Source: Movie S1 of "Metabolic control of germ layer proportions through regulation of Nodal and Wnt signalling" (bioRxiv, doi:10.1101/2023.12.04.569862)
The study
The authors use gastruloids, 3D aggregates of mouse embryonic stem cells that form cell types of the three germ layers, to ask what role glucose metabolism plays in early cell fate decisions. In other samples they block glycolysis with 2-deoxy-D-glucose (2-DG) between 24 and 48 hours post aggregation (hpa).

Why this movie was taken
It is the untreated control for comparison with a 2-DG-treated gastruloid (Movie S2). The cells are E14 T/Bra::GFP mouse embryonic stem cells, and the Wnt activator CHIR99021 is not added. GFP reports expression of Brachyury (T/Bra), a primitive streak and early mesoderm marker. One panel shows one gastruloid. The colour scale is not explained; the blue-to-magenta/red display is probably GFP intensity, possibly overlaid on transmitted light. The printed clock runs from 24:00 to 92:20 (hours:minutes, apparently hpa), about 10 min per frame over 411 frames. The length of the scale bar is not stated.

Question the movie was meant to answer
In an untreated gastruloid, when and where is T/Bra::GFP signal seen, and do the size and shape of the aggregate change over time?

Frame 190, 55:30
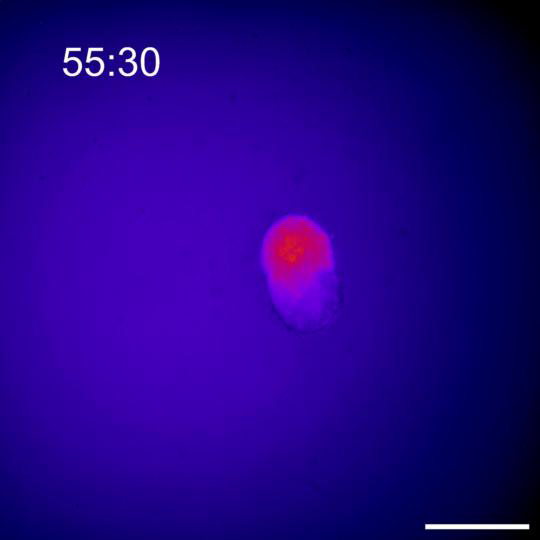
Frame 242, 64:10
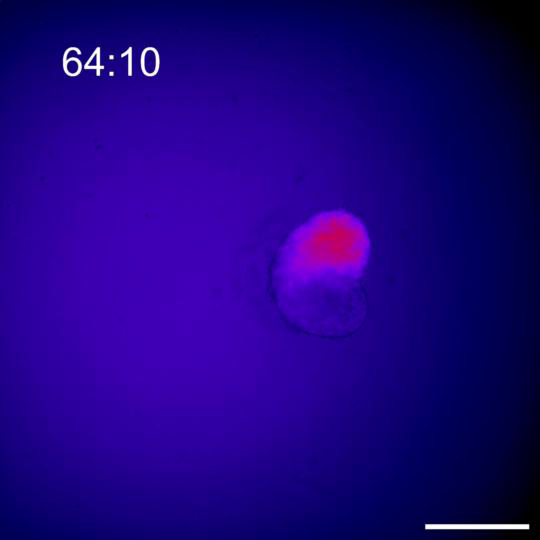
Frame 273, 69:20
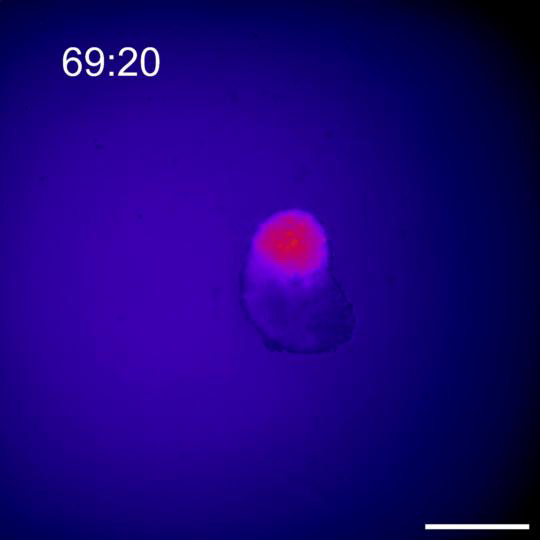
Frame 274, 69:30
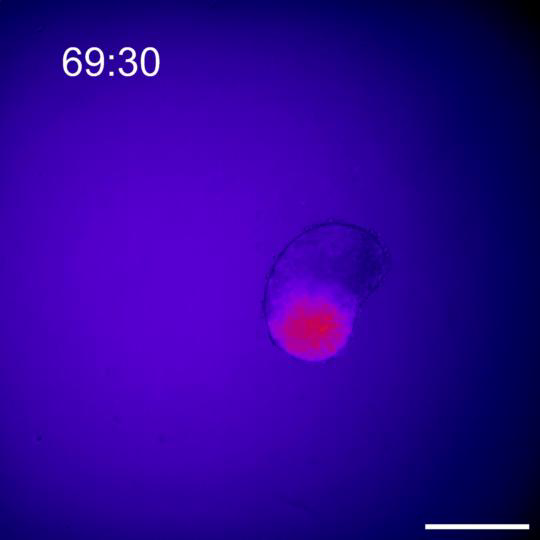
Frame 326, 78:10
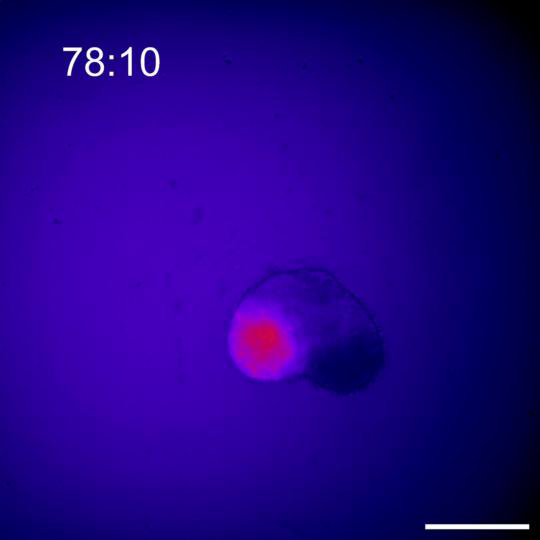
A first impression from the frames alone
The T-high cap holds a limited size, then shrinks, while nearly all added tissue is T-low. Seen: from 55:30 the cap remains one rounded domain of nearly constant, then decreasing, size, while the T-low tissue expands severalfold in projection. Inference: either T-high cells keep dividing and exit into the T-low tissue, making the cap a steady-state source, or they divide little while T-low cells proliferate faster. The first would resemble a streak or tailbud progenitor zone formed without CHIR. The movie cannot separate these routes.

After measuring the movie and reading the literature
Brachyury cap keeps its length while body grows
In the one untreated gastruloid filmed, the Brachyury-reporter cap stays within about 15% of the same projected length from 55 to 92 hours and becomes dimmer, while nearly all the added projected area lies outside it; most of the apparent shrinkage is this dimming.

Limits first. This is one gastruloid in a flat, wide-field view, and no available movie can show where cap cells go or how often they divide. The cause is therefore untested.

An untreated gastruloid first glows with the Brachyury reporter throughout and then at one end. The first reader noticed that from 55 h this bright cap stays about one size, later shrinks, and that nearly all new tissue is dark. I recovered intensity by inverting the colour table.

The central part holds for length. In 25 frames from 55 h, cap length measured in six ways changes by between -14% and +12%, while the path through the body grows by 47% on the same fit. Projected area triples, and the cap supplies between -2% and +7% of the increase. The 2-DG aggregate, measured alike, has no cap in 12 of 12 frames.

The late shrinkage is mostly not a change of size. Fixed brightness cutoffs fall, but so does peak signal, from 72 to 40. Dimming frame 190 by that factor, its shape untouched, gives most of the same loss; a genuine 0.7 shrink would have halved the half-maximum area, which it did not. Some dimming is optical, because the medium glow fades and thick tissue shadows it.

Some measurements resist a simple fixed size. The shadow-corrected half-maximum area rises 37% and the lobe outline widens, while the raw blob becomes slightly narrower. Cap volume is thus unknown.

Two routes remain open. Dark tissue could supply its own growth with a 12-14 h doubling. If instead all regions grew at the overall rate, about 16-40% of the final dark volume would come from cells that left the cap after 55 h (volume inferred from area). The same laboratory saw T+ cells divide, and lower-T cells flow away from the tip, during pole formation. I favour a contribution from exit, at about 0.55.

The source paper plots the T band in normalised length for 30 controls, where it narrows and later dims; the movie is probably typical. I found no absolute cap size, growth share or cell fate in what I could read, and its Methods and supplementary figures were not supplied. A posterior progenitor zone is the accepted picture in embryos. What is left as new is small: the nearest paper reports a proportional T domain across starting sizes to 72 h, whereas here one aggregate keeps cap length as it grows. Absolute-length kymographs of the 30 controls would test this; photoconversion with pH3 counts would separate exit from self-growth.

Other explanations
1) Slowly dividing cap beside a self-growing T-low body. For: T-low doubling needed is only 12-14 h. Against: dividing T+ cells are reported at symmetry breaking. The T-negative 2-DG aggregate grows more slowly (19.6 h doubling), but it is recovering from drug and is a weak comparator. About 0.25.
2) Cap grows in width or volume while its GFP fades. For: lobe wider, midpoint and Otsu areas up, corrected area +37%, corrected summed GFP +11%. Against: length changes only -14% to +12% by six definitions and the raw blob does not widen. The corrected values are an upper bound. About 0.2.
3) Pure display or optical artefact (medium bleaching, shadow, vignetting, splices). It explains part of the apparent shrinkage, but not a cap of steady length in a body 47% longer on the fitted trend. Rejected for the main observation.
4) Rotation or tilt foreshortening. The aggregate flips at 69:30, yet half-maximum area is 2,544 before and 2,771 px2 after and half-length 65 and 64 px. Unlikely, but a 2D view cannot exclude slow tilt.

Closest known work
NEAREST: PMC11607688 (opened, passages; T::GFP line): T pole forms without CHIR; T+ cells move, divide and exchange neighbours; lower-T cells flow away from the tip; across starting sizes the T+ domain is a similar PROPORTION of AP length up to 72 hpa. Same: T cap and probable outflow. Left as new: within one aggregate followed to 92 h, the cap keeps its length and does not keep its proportion.
PMC5702072 (opened, passages): polarised T/Bra::GFP with and without CHIR, normalised profiles over time; elongating end likened to the tail bud. No absolute cap size in the passages read.
PMC4987683 (opened, passages): Bry-GFP in embryoid bodies rises and declines, with GFP lagging mRNA. Same dimming; no stable posterior cap in the passages read.
PMC6340148 (opened, passages): mouse axial progenitors around a stable niche supply the axis; an embryo precedent for the source model.
PMC13197165 (opened, passages): pH3 maps of local mitotic fraction in gastruloids; the method needed, not matched to T in the passages read.
PMC9033300 (opened, passages): tissue flows bring an E-cadherin core to the tip, surrounded by T-Bra cells.
PMC13752376 (opened, passages): no-CHIR floating gastruloids express T late and do not elongate, unlike here.
PMC12687332 (opened, passages): medium alters anterior and Tbxt domain size; cites PI3K-driven anterior proliferation, a precedent for T-low self-growth.

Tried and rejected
Fixed-intensity cap area as a size measure: rejected, because shape-preserving dimming of frame 190 reproduces most of its fall. Half-maximum area as proof of constant size: narrowed to length, because the shadow-corrected area rises 37%, and because subtracting a uniform shadow with dimming lowers the half-maximum area of frame 190 from 2,918 to 2,154 without any change of shape. First outline method missed T-low tissue of medium brightness; replaced. Using slower 2-DG growth to prove influx into T-low tissue: rejected as unmatched. Corrected summed GFP as conserved reporter: not claimed. Searches for a lineage trace from the gastruloid T cap gave no direct match in titles and abstracts; PMC12139830 (lineage recording) and PMC13533433 were listed but not opened.

